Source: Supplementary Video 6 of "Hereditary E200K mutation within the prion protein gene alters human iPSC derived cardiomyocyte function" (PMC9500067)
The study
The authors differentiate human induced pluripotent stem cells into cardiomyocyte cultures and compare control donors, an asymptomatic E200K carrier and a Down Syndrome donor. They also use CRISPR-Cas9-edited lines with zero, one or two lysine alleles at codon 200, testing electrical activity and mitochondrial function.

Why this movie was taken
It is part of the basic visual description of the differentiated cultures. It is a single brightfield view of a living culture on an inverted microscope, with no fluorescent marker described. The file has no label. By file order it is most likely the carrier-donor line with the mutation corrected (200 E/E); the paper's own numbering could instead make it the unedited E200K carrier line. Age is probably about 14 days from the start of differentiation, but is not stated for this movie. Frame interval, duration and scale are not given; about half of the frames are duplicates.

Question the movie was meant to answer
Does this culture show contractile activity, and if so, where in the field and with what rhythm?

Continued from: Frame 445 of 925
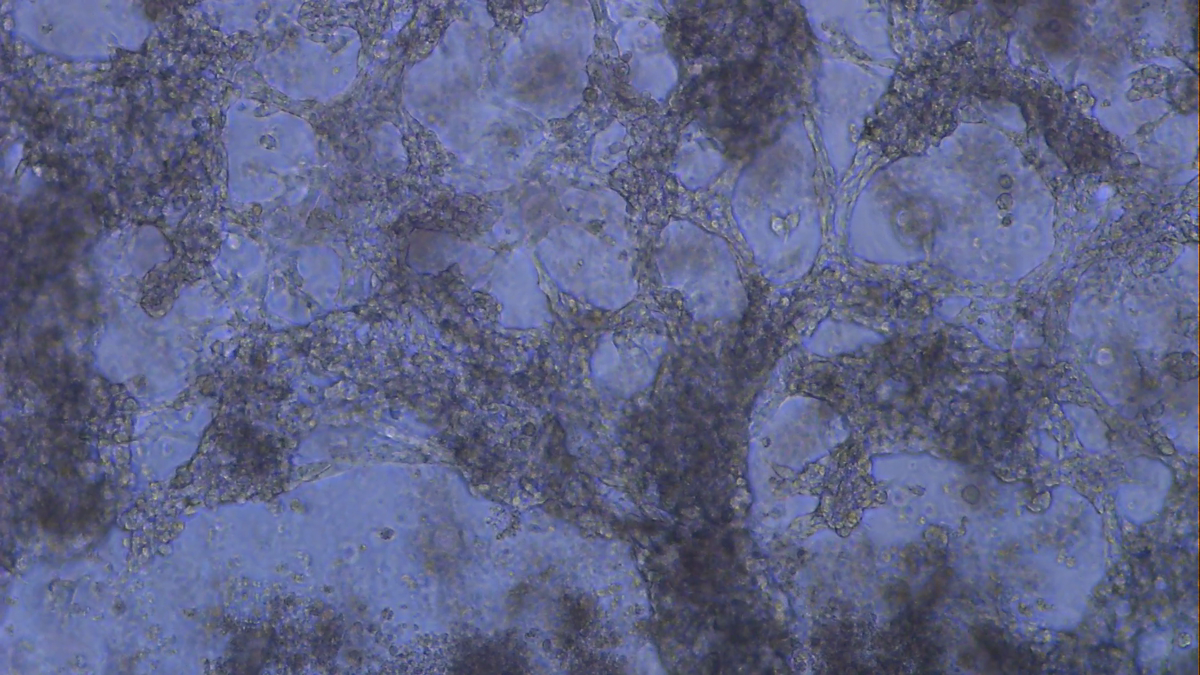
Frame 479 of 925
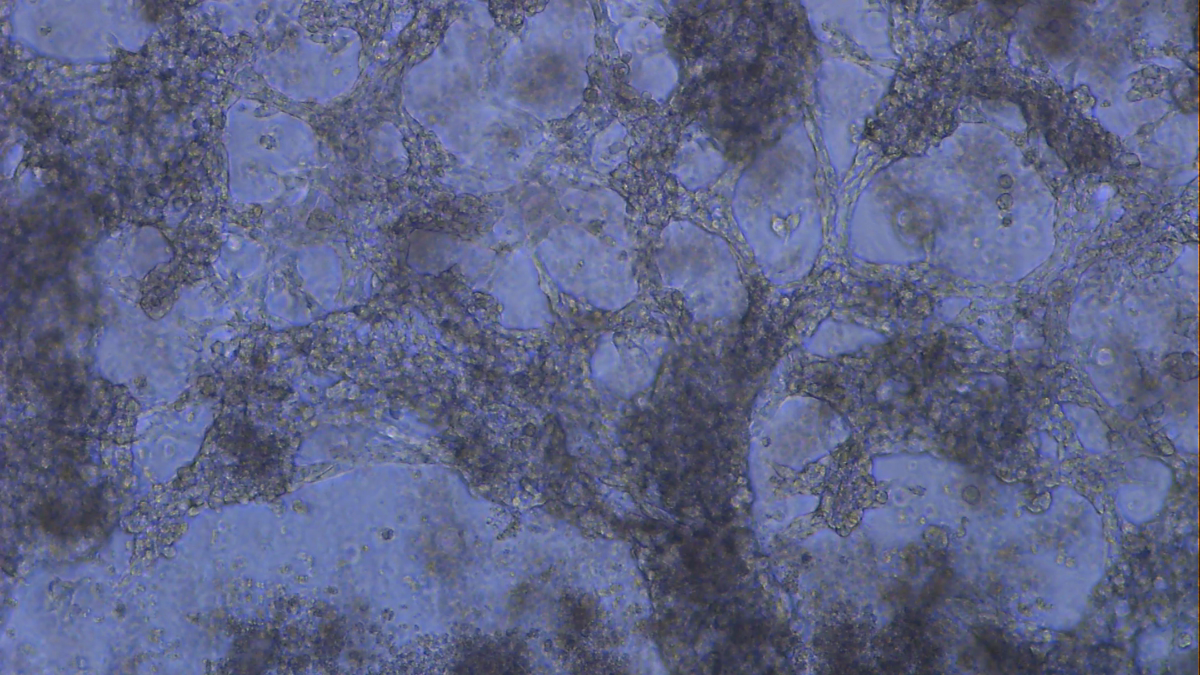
The network finishes relaxing and then rests. The foot of the central ridge, the left mass, its cluster and the blunt cell tongue lose nearly all their displacement within about ten frames, then creep back very slowly, still short of rest by less than a tenth of a cell width.

Known cardiomyocyte physiology would explain the fast part as calcium returning to stores or leaving the cells and cross-bridges detaching. The slow part probably reflects matrix and passive cells settling after several closely spaced pulls.

A beat was due between about frames 466 and 477 if the spacing of 34 to 45 frames had continued, and none occurred. After its longest gap, the train has therefore at least paused: the pacemaker may have failed to reach threshold, or its impulse may not have left the leading site.

The aggregate at the right edge twitches once, just as the interval ends and about 74 frames after its last, so the second pacemaker continues while the first is silent.

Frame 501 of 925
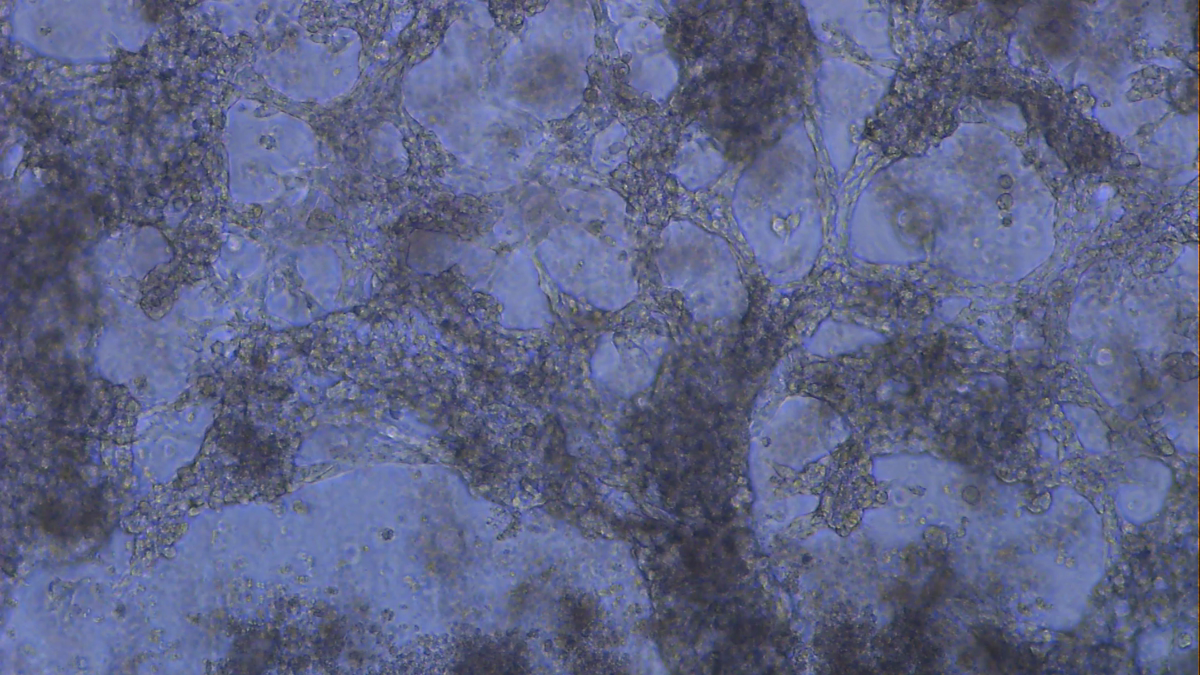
The network stays at rest, so the beat train has stopped for now. The left mass, its cluster, the blunt cell tongue and the foot of the central ridge make no pull and recoil. Nearly 70 frames have passed since the last network beat began, well beyond the 34 to 45 frames that separated beats in the train.

Only a faint creep continues as tissue that was pulled repeatedly returns towards its earlier resting place. This is what a passive, viscoelastic matrix would do after the muscle has relaxed; a slow decline of residual calcium could contribute.

The aggregate at the right edge relaxes from the twitch that was under way as the interval opened and is still again by about frame 485. Its recovery within a few frames shows that the silence of the network is not a fault of the whole culture, such as a sudden loss of energy supply or a change in medium. The pause is more likely to lie with the network's own pacemaker or with conduction away from it, but excitation is not reported.

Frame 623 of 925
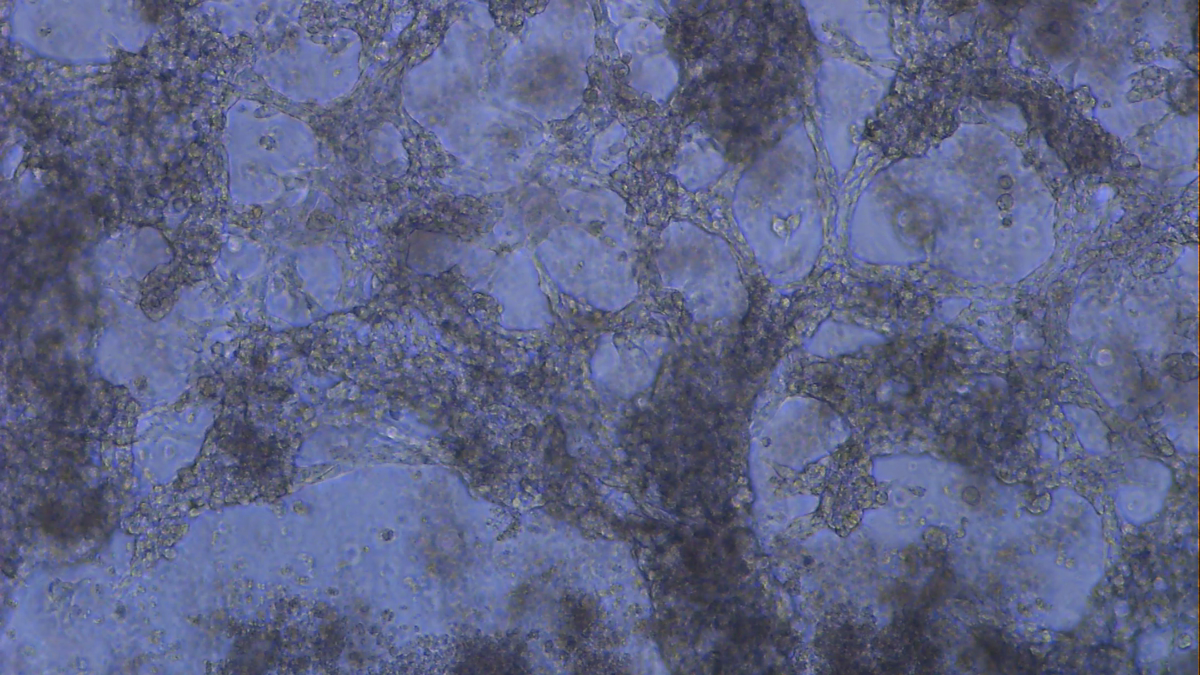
The network makes no contraction over this long interval, which extends its rest to about 190 frames since the last beat began. The left mass, the blunt cell tongue, the clump across the small gap and the central ridge stay in place apart from a very slow return towards the shape they had before the beat train. The tissue therefore recovers after six beats without lasting shortening.

The aggregate at the right edge twitches once, near frame 577, about 98 frames after its last. Its spacing had been about 74 to 82 frames, so its pacemaker has slowed too, though less than the network's. Two sites slowing together could point to a shared influence such as temperature, fuel or pH, but one longer gap is weak evidence.

A train of beats ending in a long silence suggests a pacemaker that drops below threshold, stores that need time to refill, or an impulse that fails to leave its origin. The movie shows only the missing movement and cannot choose between these.

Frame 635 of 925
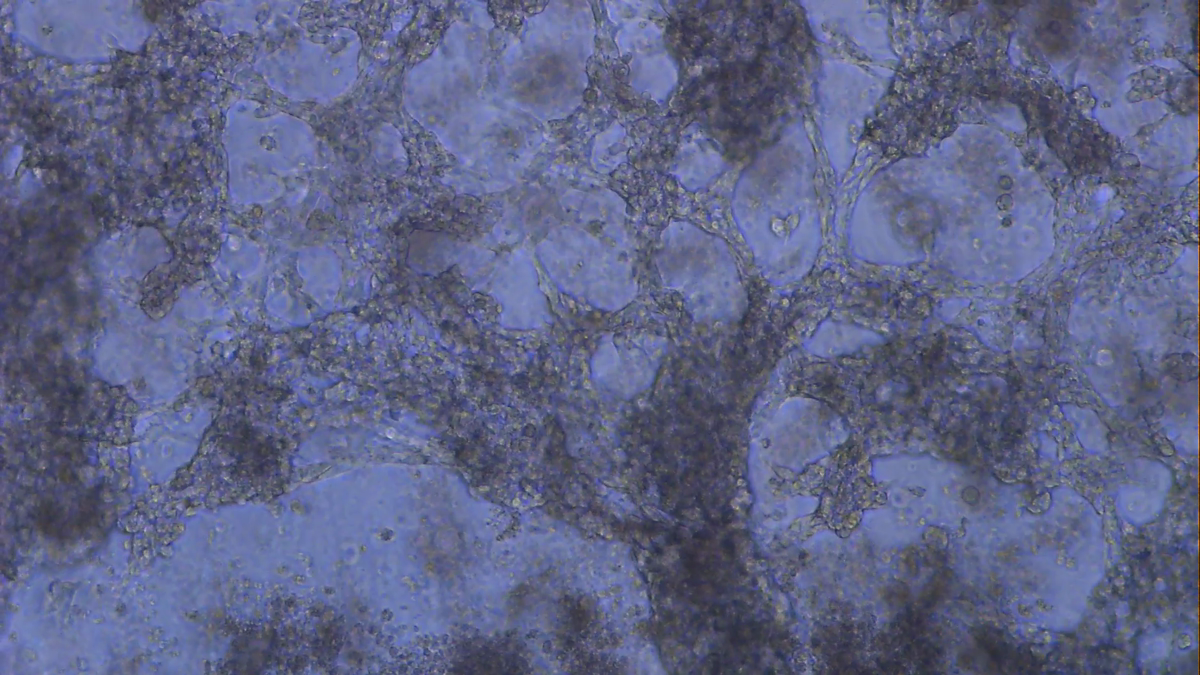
The network contracts again after a rest of about 191 frames, and the start of the beat can be followed closely. By frame 625 the foot of the central ridge and the tissue towards the right edge are being pulled away while the left mass has barely moved. By frame 627 the left cluster is towed towards the ridge and the slender cords above the ridge are pulled down towards its foot. Near frame 628 the cluster reverses, and by 631 the left mass has drawn it in by almost a cell width. The tissue between the two regions now moves towards the left mass.

This is the same sequence as before, so the leading site and the route to the left mass have survived the silence. The leading pull points out of the field at the lower right, so the pacemaker itself may lie beyond the view. Calcium-driven shortening probably spreads from there through coupled myocytes.

At the end the cluster holds about a third of its displacement. The aggregate at the right edge is only carried along. The strength is undiminished, so the pause reflects how often the network fires, not how strongly it contracts.

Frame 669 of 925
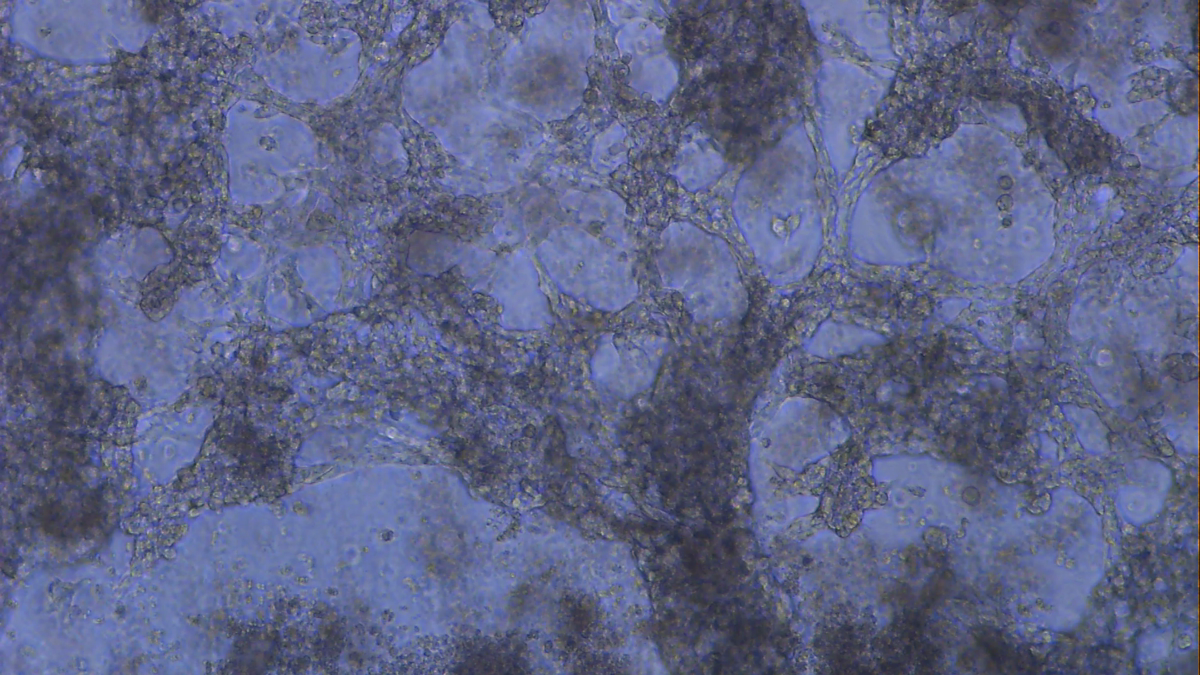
The network finishes relaxing and then rests, with no second beat. The foot of the central ridge and the left cluster lose most of their remaining displacement in the first few frames, and a small remainder fades slowly.

By the end about 46 frames have passed since the beat began. In the earlier train the next beat always came within 34 to 45 frames, so this one has not started a new train. An isolated discharge is what a pacemaker close to threshold would give, firing once and then failing to return. Depleted calcium stores are a less natural explanation, because the network had rested for a long time and a single beat should not empty them again.

The cords, the blunt cell tongue and the clump across the small gap settle back where they were before the beat. The aggregate at the right edge is quiet.

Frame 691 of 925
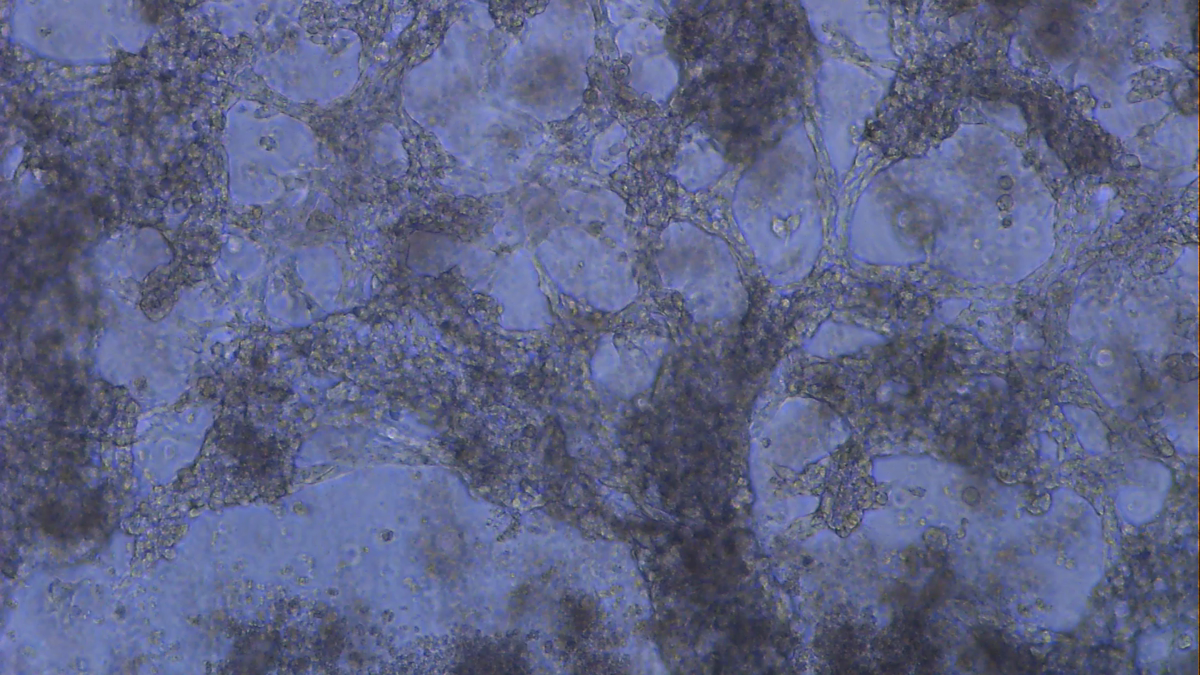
The network stays at rest, while the small aggregate at the right edge twitches again as the interval ends. The aggregate shifts towards the edge by about a fifth of a cell width near frame 691, in the same direction as in its earlier twitches. It last twitched by itself about 114 frames ago, its longest gap yet.

It was pulled by the network's beat partway through that gap but neither fired with it nor, as far as can be seen, kept to its earlier spacing of about 80 frames. A tug or a small depolarising or hyperpolarising current from the network could have delayed it, or its own pacemaker may simply be slowing.

The foot of the central ridge, the left mass and the cords between them hold their places, nearly 70 frames after the last network beat began. The two sites therefore keep separate rhythms, one slow but repeating, the other with long silences.

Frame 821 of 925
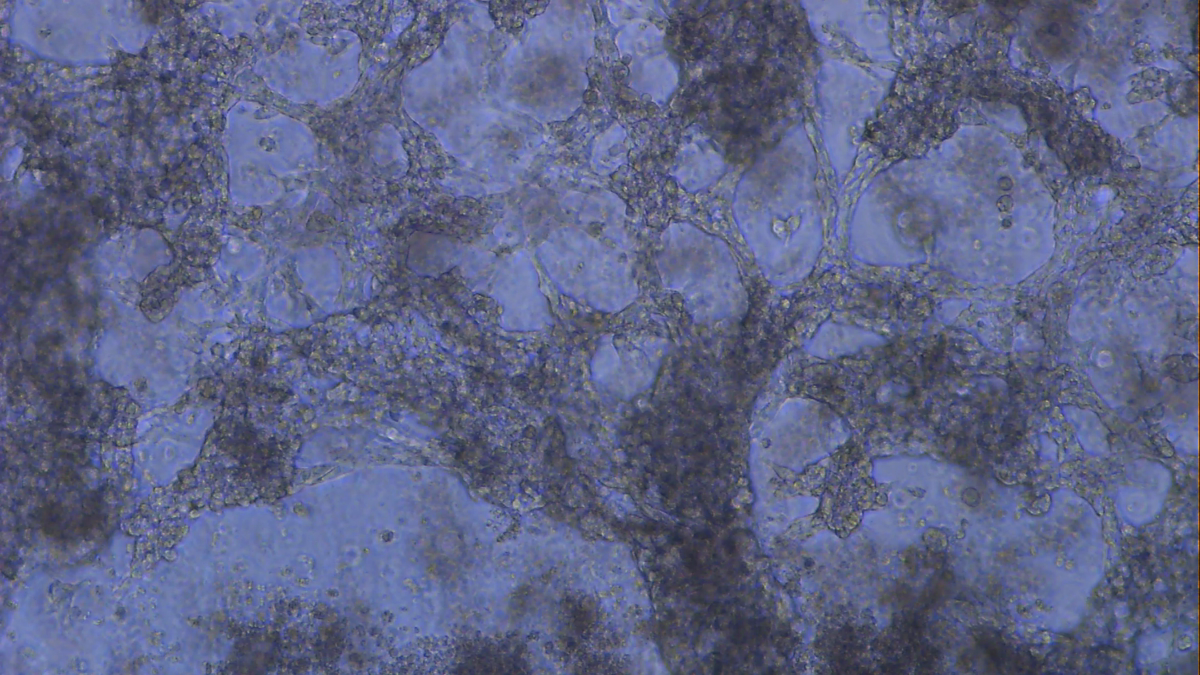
The network makes no contraction in this long interval, so its rest now approaches 200 frames. The left mass, its cluster, the blunt cell tongue and the foot of the central ridge hold their places apart from a faint return towards the shape they had before the last beat. Single beats separated by rests of this length show that the network's pacemaker is no longer cycling as it did in the train.

The aggregate at the right edge relaxes from the twitch under way as the interval opens and twitches once more near frame 775, about 84 frames later. That brings it back close to its earlier spacing, so the longer gap before was a delay rather than a lasting slowdown.

Continued local beating shows that at least these cells can still fire, cycle calcium and shorten. The larger network probably has the same machinery, since its last beat was as strong as the others; what it lacks is a frequent trigger, or a path for that trigger. Neither can be seen without voltage or calcium.

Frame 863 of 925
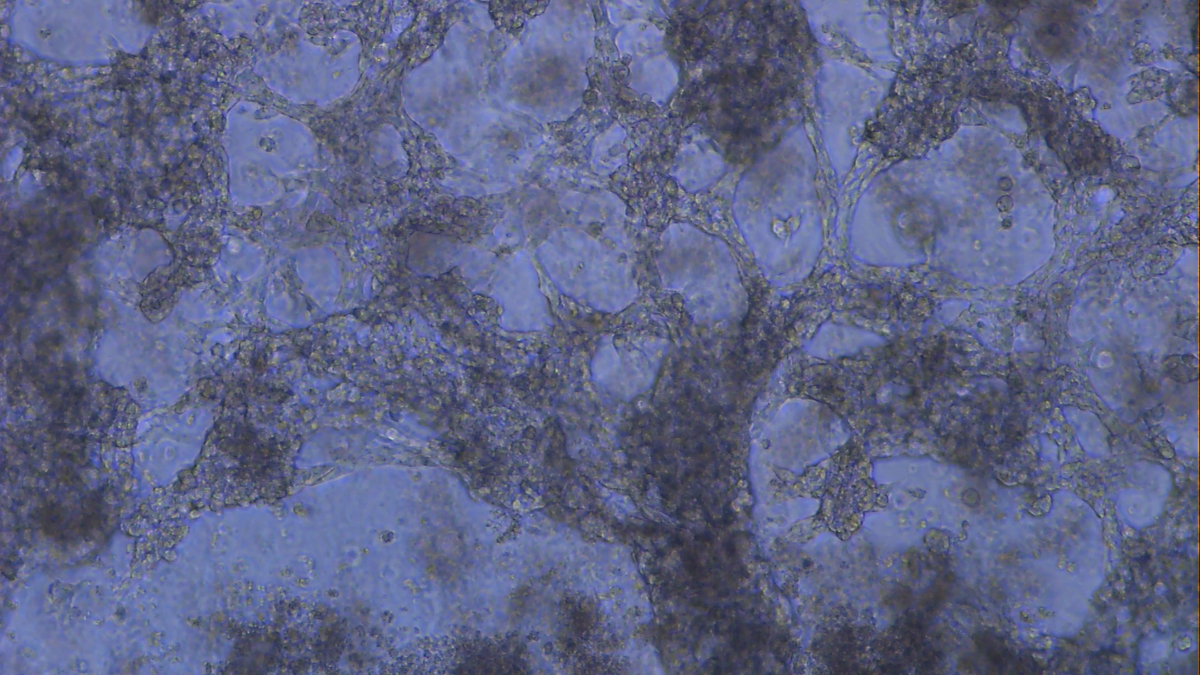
The network rests until the very end of this interval, when a new beat begins. In the last frame the foot of the central ridge and the tissue towards the right edge have just started to pull away, by a small fraction of a cell width, while the left mass, its cluster and the clump across the small gap are still at rest. This is the leading site of every earlier beat, so contraction is probably starting there and has not yet reached the left.

About 239 frames have passed since the previous beat began, a rest about as long as the first one in the movie. The network thus fires rarely but has not stopped.

Before this, the lobed mass, its tongue and the thin bridges beside it kept their spacing, and the aggregate at the right edge was quiet. Nothing visible in the tissue prepares the beat; the slow approach to threshold that probably precedes it is electrical and chemical and leaves no movement.

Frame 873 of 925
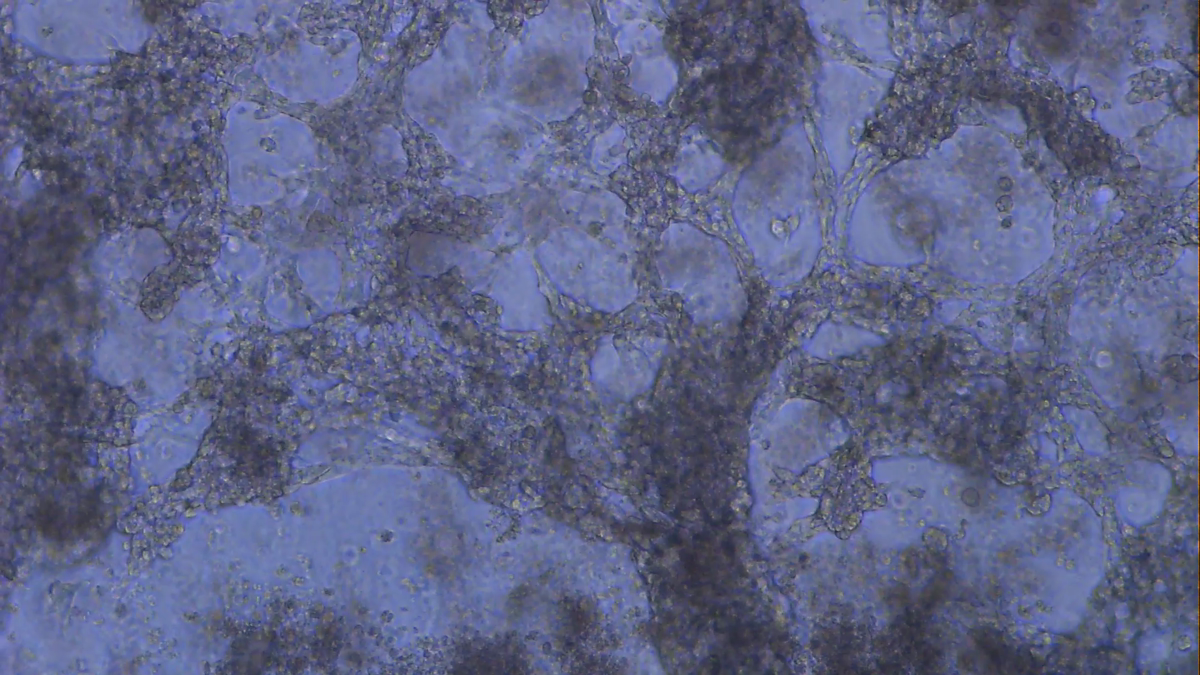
The beat that began at the lower right now spreads across the network. The foot of the central ridge peaks near frame 867, having moved about a cell width. The left mass is towed towards it at frame 865, reverses near 866 and draws its cluster up and in, peaking near 869, and about 40 per cent of that displacement remains at frame 873. The blunt cell tongue moves nearly as far as the cluster, and the clump across the small gap by more than half a cell width.

The rise within about four frames fits calcium release recruiting each region quickly; the lag between the regions fits excitation taking a few frames to cross the cords, or the left mass responding to being stretched. The beat is as strong as those in the train, so a long rest neither weakens nor clearly strengthens it.

Near frame 873, while the network is relaxing, the aggregate at the right edge gives its own twitch, about 98 frames after its last. It follows the network's start by about ten frames, but elsewhere its timing bears no fixed relation to network beats.

